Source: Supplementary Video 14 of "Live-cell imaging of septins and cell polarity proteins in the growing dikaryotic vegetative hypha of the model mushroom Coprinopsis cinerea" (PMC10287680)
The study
The authors tag septins (filament-forming GTP-binding proteins), cell polarity proteins, F-actin and nuclear proteins with fluorescent proteins and film living hyphae with two nuclei per cell. These hyphae grow at the tip and divide with formation of a side outgrowth (clamp cell) and cross-walls (septa).

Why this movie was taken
To follow the kinase CcCla4 and the septin CcCdc3 together in one hypha around the time of septation. Strain Dik#13, with untagged native proteins also present; spinning-disk microscope. Four stacked panels show the same field: CcCla4-EGFP (green), mCherry-CcCdc3 (red, labelled mChe-CcCdc3), Merge1 (green and red), and Merge2 (apparently the merge plus transmitted light). Yellow arrowheads mark a position along the hypha; their meaning is not stated. No clock is printed, and the frame interval and the length of the white scale bar are not given.

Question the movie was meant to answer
Where in the hypha are CcCla4 and CcCdc3 found over time, and how do their distributions compare?

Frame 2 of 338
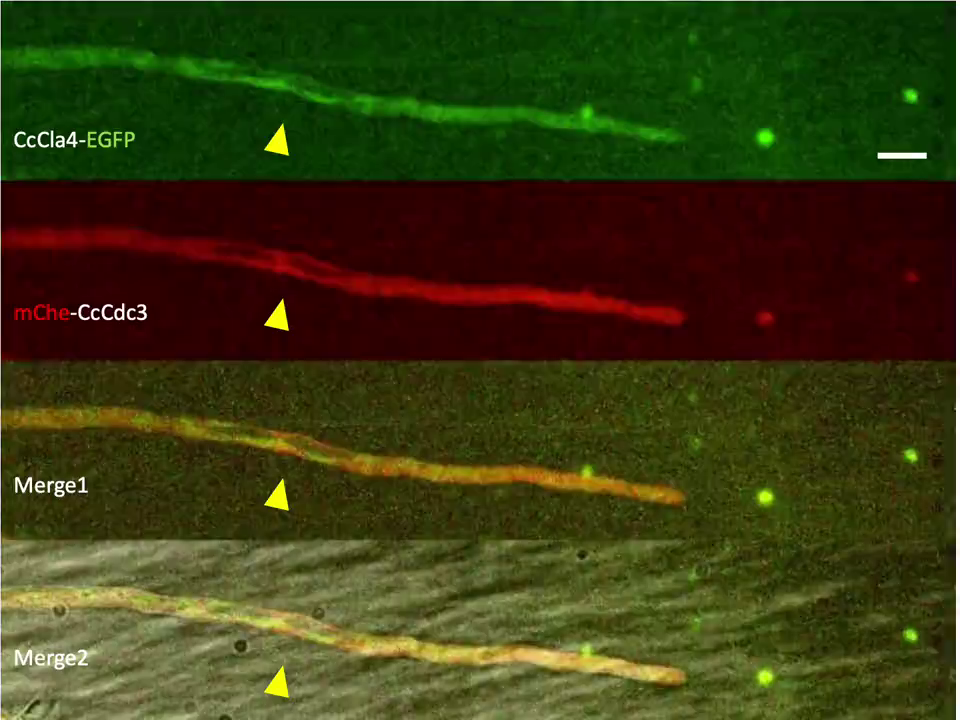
This is the leading cell of a dikaryotic hypha, a tube holding two unfused nuclei that extends only at its apex, where vesicles deliver new membrane and wall. When the nuclear pair divides, such a cell normally grows a backward-curving clamp cell and builds two septa, one across the hypha and one at the clamp's base, so each daughter regains both nuclear types. Septins such as CcCdc3 assemble with partner septins into filaments on the cortex. Cla4 is a PAK-family kinase; in budding yeast, cells lacking it put septins at the bud tip instead of the neck (PMC4916205). The title card says the arrowheads mark where the clamp cell emerges, that images were taken every 20 s over 1.2 h (about 13 s per movie frame), and that the bar is 10 µm.

For now the cell looks polarised but not dividing: no clamp bulge or cross-wall is visible. Both proteins run along the whole hypha, and neither forms a band. CcCdc3 stays strong right to the rounded apex, whereas CcCla4 fades somewhat there. CcCdc3 thins into lengthwise strands around two dim spaces, each 8–10 µm long, one on either side of the clamp site. These are probably the two nuclei: in the study's histone movie, a long nuclear pair lies at the clamp site before it divides. The spots ahead of the tip lie outside the hypha, so they say nothing about polarity.

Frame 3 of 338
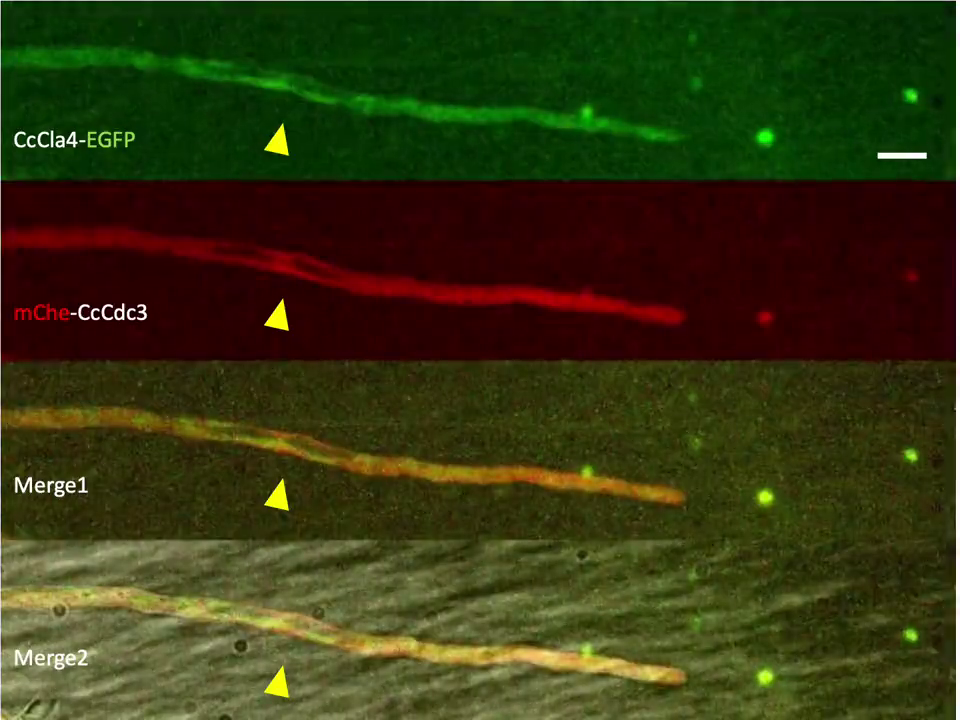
The hypha holds its pre-division state over this single frame step: the apex has not measurably advanced, no clamp outgrowth or septum has started, and neither protein has gathered into a band.

The CcCdc3 strands beside the arrowhead persist with only slight changes in outline, so they are a real feature of this stretch of the cell rather than noise. The two proteins are also not matched there. CcCdc3 dominates the thin strand along one flank, while CcCla4 is relatively stronger in patches and streaks along the other side and just behind. Cytoplasm squeezed around a vacuole or nucleus should carry both proteins in similar proportion, so the mismatch slightly favours some CcCdc3 being in cortical filaments. It is weak evidence, because organelles moving between exposures of the two channels, or a difference in focus, could produce the same offset.

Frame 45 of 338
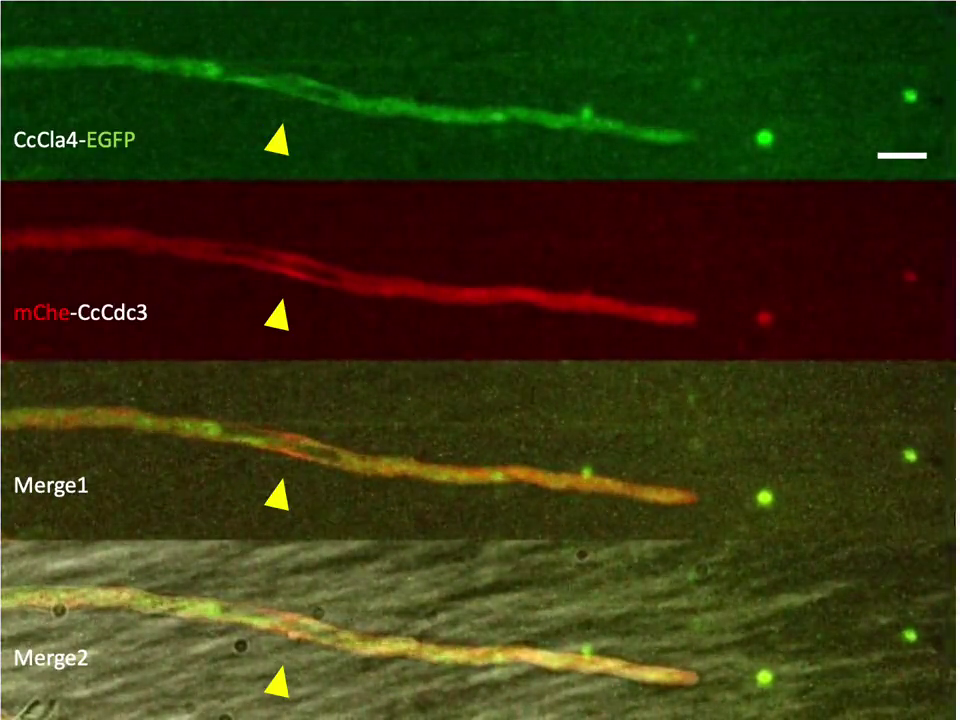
The hypha is still elongating by tip growth while, late in the interval, it begins to push out a second site of growth. Its apex advances gradually, by about 3 µm in 9 minutes, while the older tube keeps its course, as expected if new wall is added only at the tip. CcCdc3 continues to fill the advancing apex, and CcCla4 remains weaker there, so neither protein forms a distinct apical cap. On the flank facing the arrowhead, a small refractile bump appears in transmitted light by about frame 35–45. Its place, marked on the title card as the clamp site, makes it probably the first sign of the clamp.

Beside and just ahead of the arrowhead, CcCla4 now also splits into thin strands around a dim, elongated interior, much as CcCdc3 does. Both proteins being excluded from the same long space fits a large organelle, most likely a nucleus, pressing the cytoplasm against the cortex. The flank strand by the bump is nonetheless the brightest CcCdc3 here, so some cortical septin at the clamp site remains possible. Behind the arrowhead, CcCla4 brightens in a patch without a matching rise in CcCdc3. With no transverse band, this is not evidence of septum assembly.

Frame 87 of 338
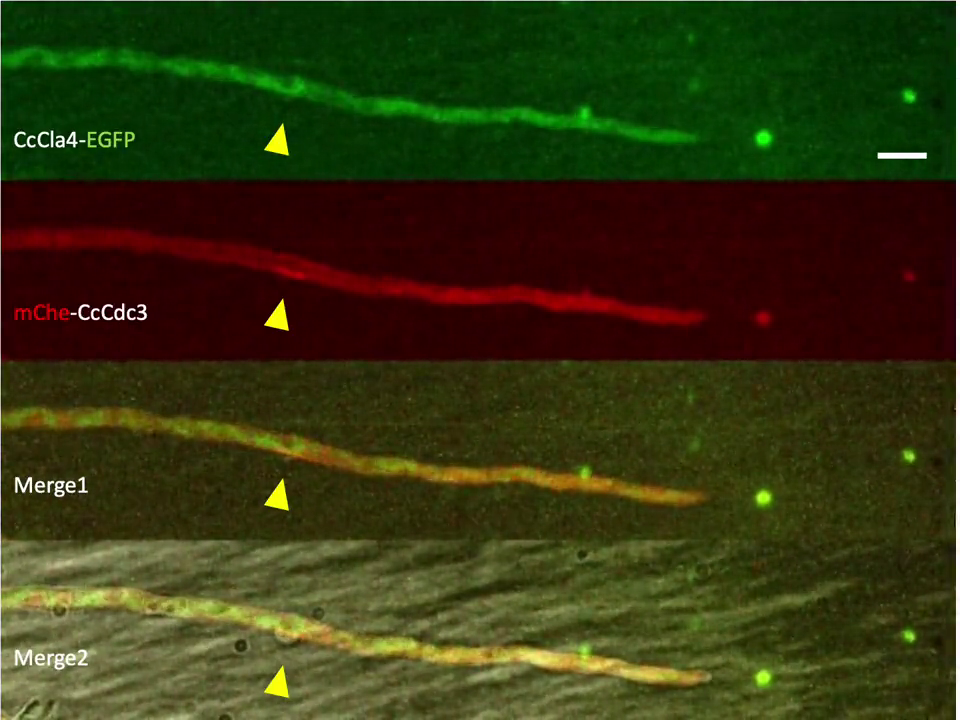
The hypha is growing a clamp cell, and its nuclear pair is probably entering mitosis beside it. The small bump on the flank at the arrowhead swells over the interval into a rounded bulge roughly 5 µm across. The cell is therefore building wall at a second, lateral site while the apex keeps growing, here by almost another 3 µm in 9 minutes. There is still no septum.

At about frames 76–80 CcCdc3 floods both dim spaces within about a minute. CcCla4 fills them more slowly, and the one on the apical side is still dim at the end. Two separate spaces filling together is hard to explain by a moving vacuole. It fits the two nuclei becoming leaky, or condensing, in step; another basidiomycete, Cryptococcus, opens its nuclear envelope transiently in mitosis (PMC6392335). No nuclear marker is present, so this is inference.

A short CcCdc3 streak persists on the bulge's flank after the spaces fill, so squeezed cytoplasm no longer explains it and cortical septin at the clamp's base is likely. CcCla4 has a small brighter patch nearby, but similar patches occur elsewhere along the tube, so I would not yet call it recruitment. Neither protein forms a ring or a transverse band.

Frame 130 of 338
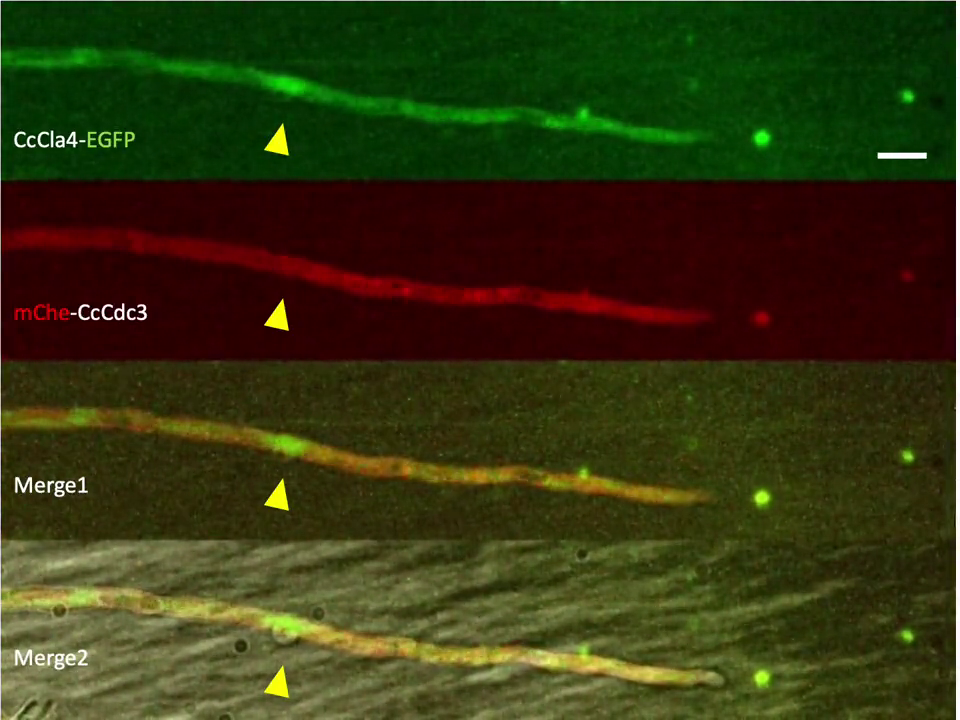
The nuclear pair now appears to divide and its daughters separate, while CcCla4, but not CcCdc3, concentrates in the tube at the clamp's base. CcCla4 fills the last dim space by about frame 97. At about frame 101 it gathers abruptly into a compact patch, and by about frame 116 it is roughly twice as bright as the tube nearby.

From about frame 111, small dim spots lacking CcCla4, and mostly CcCdc3 too, leave this region. Two run toward the apex and one runs back. The leading one is already some 30 µm ahead of the clamp within about a minute, then slows; by the end the two stand roughly 22 and 50 µm ahead. This is how daughter nuclei behave in the study's histone movie, where two go forward, one goes back and one enters the clamp. I cannot see the fourth here. Fast nuclear movement at telophase is also known in Schizophyllum (PMC8950801).

CcCdc3 beside the clamp stays smooth, and its flank streak fades by about frame 105, so thicker cytoplasm does not explain the CcCla4 patch. CcCla4 may be recruited by polarity signals such as Cdc42, or associate with the dividing nuclei. The bulge reaches full size by about frame 107 and then stops moving backward. The apex creeps forward another 3 µm, and neither a septum nor a septin ring is visible.

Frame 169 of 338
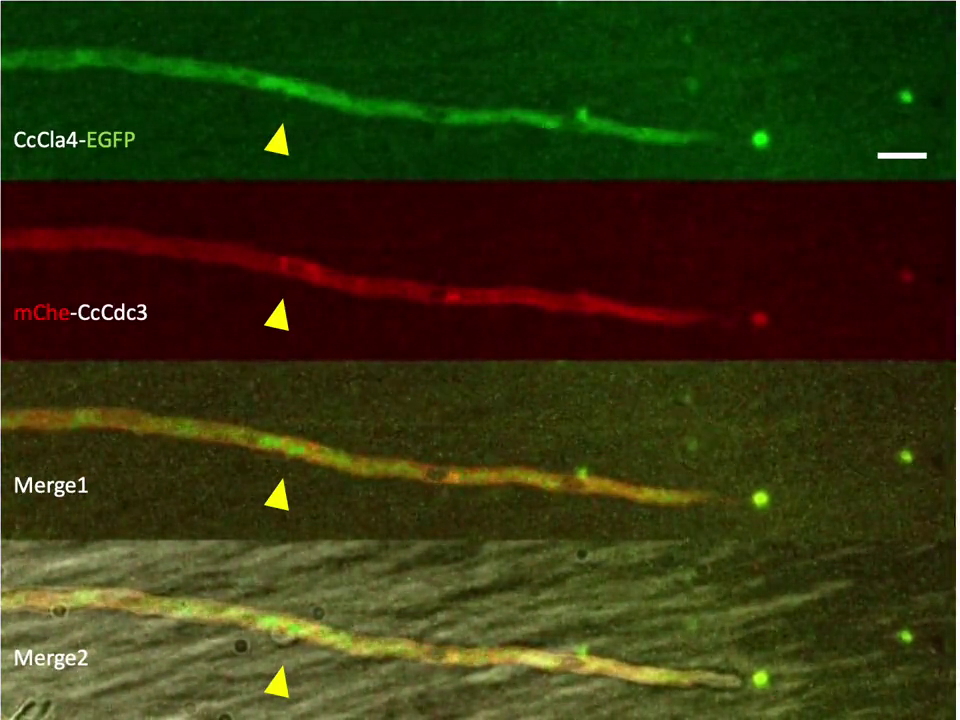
The hypha now builds a CcCdc3 band across the tube at the clamp's base, just as CcCla4 loses its compact patch there. The CcCla4 patch fades and spreads along the tube and ends as separate streaks. CcCdc3 first brightens near the flank opposite the clamp, from about frame 140–150, and by about frame 165 it forms a narrow transverse band spanning most of the tube. It begins as two brighter points, as an optical slice through a ring would show, though a plate is not excluded. The band starts some 7–10 minutes after the nuclei separated, an order that fits a septum being placed between them. A brighter CcCdc3 spot just ahead of the band is brief.

Further toward the apex, the two dim spots, probably the daughter nuclei bound for the tip cell, slow down. The leading one stops about 60 µm from the clamp, the following one is still creeping forward, and the rear one leaves the field. A CcCdc3 spot travels just ahead of the following one, with only a weak CcCla4 rise. It moves with an organelle, so CcCdc3 brightening alone does not identify a septation site.

The apex advances nearly 4 µm, but its fluorescence fades, possibly because it leaves focus. The clamp's bulge neither swells nor reaches further back.

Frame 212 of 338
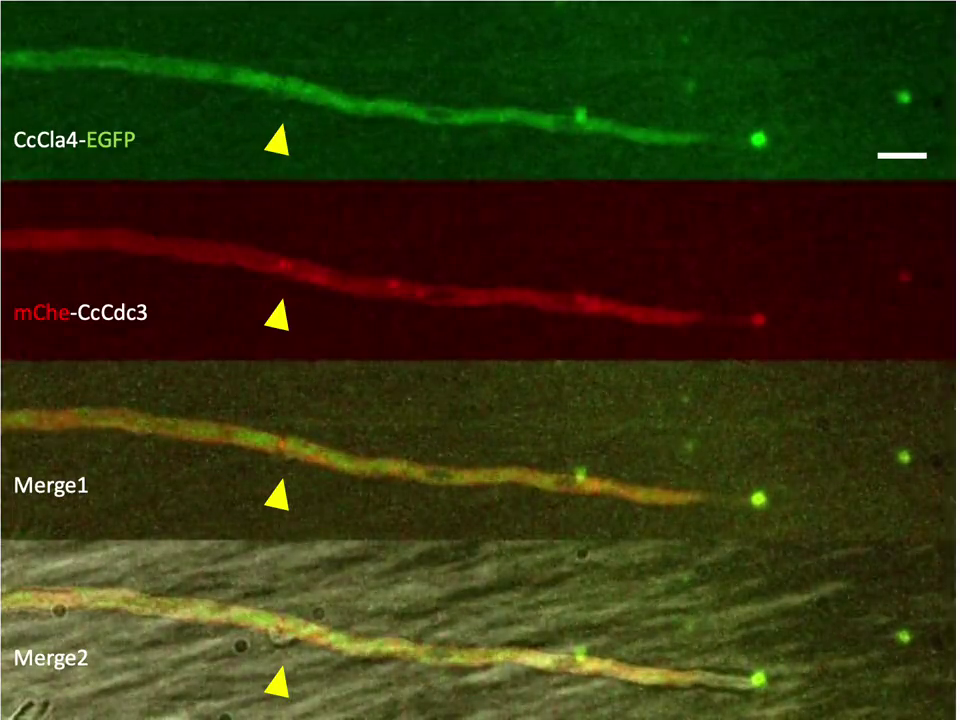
The hypha now appears to be closing a septum at the CcCdc3 band. The band is strongest at about frames 175–195, then narrows: from most of the roughly 4 µm tube it shrinks, by about frame 200, to a spot well inside the tube. It holds its position along the hypha while the surrounding cytoplasm shifts. This shrinkage, over about 7 minutes, is what a septin ring riding the inner edge of a growing cross-wall would show, although septin leaving the margins first would look similar.

Two other signs appear at the same place. From about frame 180, CcCla4 shows a narrow transverse gap, and from about frame 190 a faint line begins to emerge across the tube in transmitted light. Both suggest a cross-wall is forming. CcCla4 does not join the band: its remaining streaks disperse by mid-interval, so its enrichment has come and gone around the time CcCdc3 assembles. It might help prepare the site, but sequence alone does not show that.

Nearer the apex, the following presumed nucleus has stopped about 30 µm from the clamp. The CcCdc3 spot ahead of it fades by about frame 185 while the dim space remains, so that spot was transient. The apex advances about another 4 µm; the clamp's outline does not change.

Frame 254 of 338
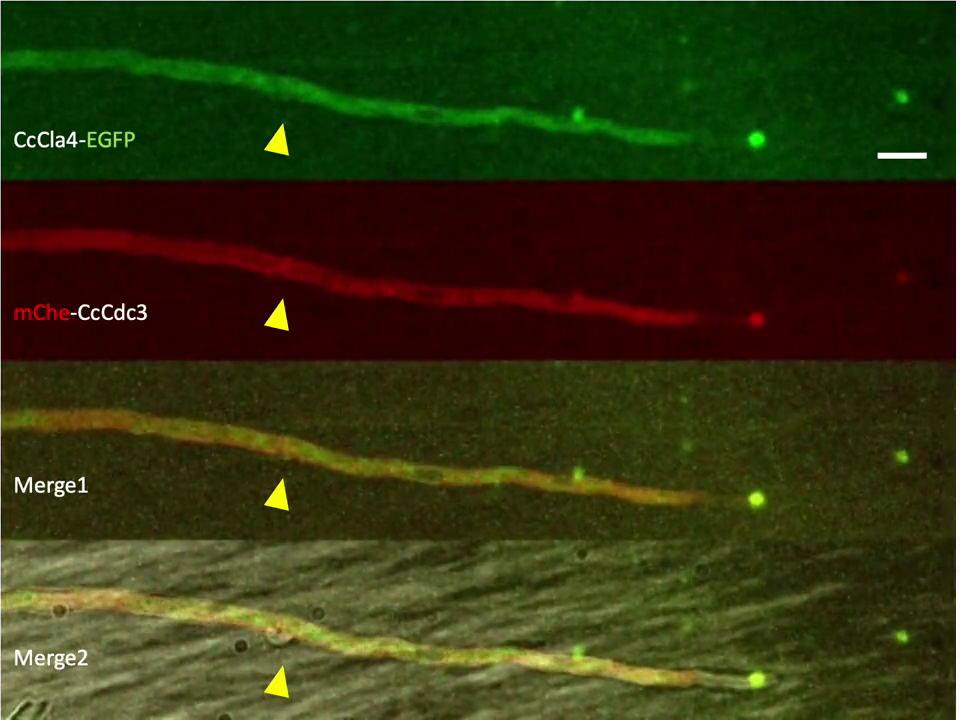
The hypha is now losing its concentrated CcCdc3, while the signs of a new cross-wall stay. The central spot left by the narrowed band weakens from about frame 220 and has gone by about frame 240. In its place CcCdc3 is only slightly and broadly raised on the apical side of the site. It loses contrast against neighbouring cytoplasm, so bleaching alone is unlikely. The gap in CcCla4 and the faint line in transmitted light persist at the same position, which makes a simple focus shift less likely than septin disassembly as the wall closes. In yeasts, septin rings are remodelled and dismantled around cytokinesis. CcCla4 does not return as a patch or form a band there. Whether the wall is sealed, and whether the clamp has its own septum, cannot be told.

Nearer the apex, the following presumed nucleus stays put and lengthens slightly, from about 4 to 5 µm. CcCdc3 brightens again at its leading end at about frames 232–250, with little CcCla4 at that spot, and fades by the end.

The fluorescent end does not advance, but the hyphal outline does, by about 4 µm, and passes the bright bead ahead, so the true tip is probably out of focus. The clamp remains a compact bulge.

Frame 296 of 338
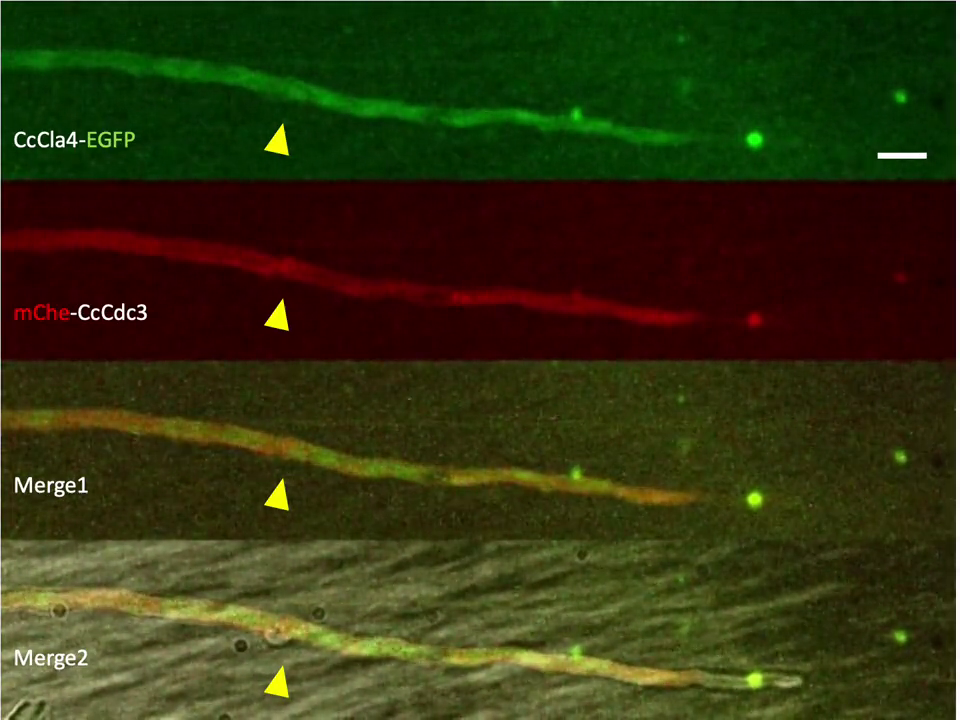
The hypha is still growing at its tip, which supports the view that the stalled fluorescence marks where the tube leaves the focal plane, not where growth stopped. In transmitted light, the rounded apex advances steadily by nearly 6 µm in 9 minutes, about 0.6 µm per minute and faster than in the early intervals, moving on beyond the bright bead. The bead therefore does not belong to the growing apex, and neither protein's distribution at the true tip can be judged.

At the clamp's base the new cross-wall probably stands. The faint line across the tube sharpens in transmitted light and CcCla4 keeps its narrow gap there, while the CcCdc3 band does not rebuild. CcCdc3 is only broadly a little brighter on the apical side of the gap, so septin there may have spread or remained on the cortex. The clamp bulge does not lengthen.

Nearer the apex, a CcCdc3 spot reappears by mid-interval at the leading end of the following presumed nucleus and stays there, with a weaker CcCla4 rise. The mismatch makes displaced cytoplasm an incomplete explanation; septin gathering beside the organelle is possible, but there is no ring.

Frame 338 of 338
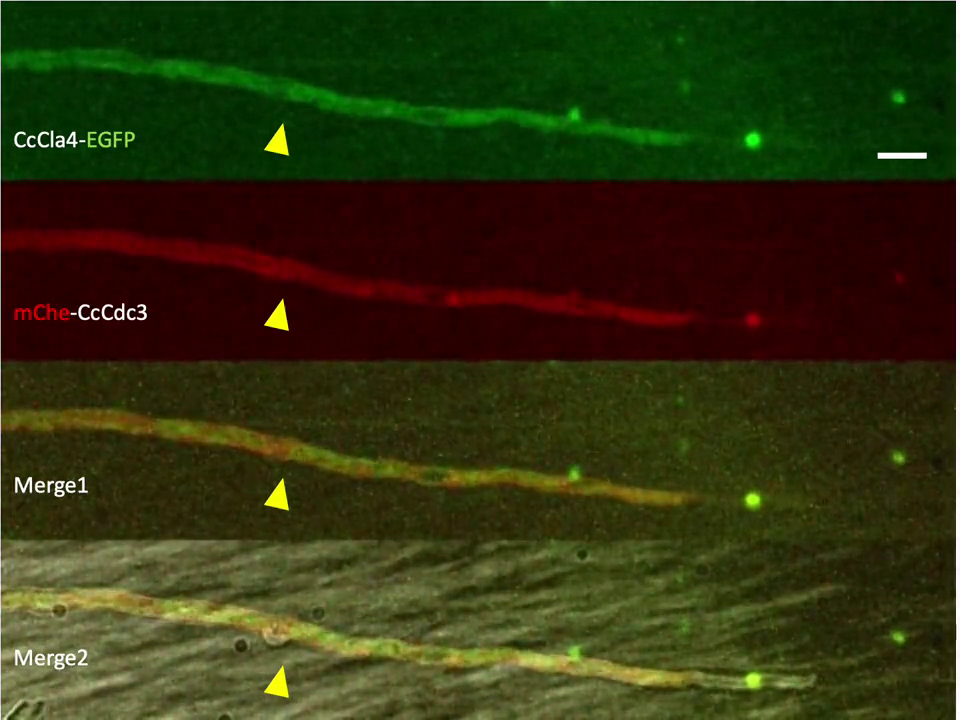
The hypha ends the movie still growing at its tip, with its CcCdc3 band gone and a probable cross-wall left at the clamp's base. The apex gains another 3 µm or so in transmitted light. At the clamp, CcCdc3 barely stands out from the cytoplasm, while the gap in CcCla4 and the fine line across the tube in transmitted light remain in the place where the band had been. Septin disassembly after the wall formed would explain this. The clamp has not lengthened, and neither its fusion with the cell behind nor a septum at its own base can be seen, so the full division is not shown.

Nearer the apex, the CcCdc3 spot fades, then brightens again beside the dim space that excludes both proteins, probably a nucleus. Its fluctuation fits loosely held septin or cytoplasm gathered at the organelle better than a stable assembly.

Overall, both proteins fill the hypha, but their local enrichments differ. A CcCla4 patch came first, as the nuclear pair appeared to divide; then a CcCdc3 band formed, narrowed inward and vanished, without matching CcCla4. That order does not show that CcCla4 builds the band.

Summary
The leading cell of this dikaryotic hypha extends at its apex while it grows a clamp and probably septates behind the tip. The title card gives 20 s per image, 1.2 h in all (about 13 s per frame), a 10 µm bar, and arrowheads at the clamp site. The apex gained about 30 µm, or three scale bars after correcting for drift, speeding up from about 0.3 to 0.6 µm per minute. From about frame 169 its fluorescence stopped short, probably because the tip left focus. At first two long dim spaces flanked the clamp site, probably the nuclear pair. The clamp bulge began by frame 35–45 and reached full size by about 107. CcCdc3 filled both spaces at frames 76–80. A CcCla4 patch appeared at the clamp's base at about 101. From 111, dim spots ran out, two forward and one back, as daughter nuclei do in the study's histone movie. CcCdc3 formed a transverse band by about 165, narrowed to a spot by about 200 and was gone by about 240. A gap in CcCla4 (from about 180) and a faint transmitted-light line (from about 190) persisted at that place, so a cross-wall probably formed.

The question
The movie answers this largely for the septation site. Both proteins run through the cytoplasm along the hypha and are kept out of the presumed nuclei. At the clamp's base they concentrate at about the same place but at different times and in different forms: CcCla4 as a compact patch (about 101–135) that spreads into streaks (169), CcCdc3 as a streak on the clamp's flank (to about 100) and then a band (about 150–220). CcCla4 never forms a matching band and is instead interrupted there. Near the apex CcCla4 is somewhat weaker than CcCdc3 (frames 2 and 45), with no apical cap, although the study's closer movie of the same pair shows a CcCla4 cap; later frames cannot be judged there. One hypha and one optical view without a wall stain cannot prove that the band is a complete ring, that the septum sealed, or that CcCla4 controls CcCdc3.

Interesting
First, the CcCla4 patch appears just before the presumed nuclei separate and precedes the CcCdc3 band by about 10 minutes. CcCla4 may help prepare the cortex, or may gather around the dividing nuclei. I am fairly sure of the order in this cell, but not of the cause. Filming many cells with a nuclear marker, then inhibiting or depleting CcCla4, would test both.

Second, CcCdc3 entered both presumed nuclei together and faster than CcCla4 did. Leaky nuclear envelopes at mitosis would explain this, as in Cryptococcus (PMC6392335), but the difference between the two proteins is unexplained. A nuclear-envelope marker with free mCherry as a control would help.

Third, the CcCdc3 band narrowed inward as signs of a cross-wall appeared. Septin may ride the closing septum, or may leave the tube's margins first. Z-stacks with a wall stain would separate these. A CcCdc3 spot also comes and goes ahead of one forward-moving presumed nucleus (about frames 135–183, 232–250 and later), with a weaker CcCla4 rise; I cannot say whether it is septin assembly or gathered cytoplasm.

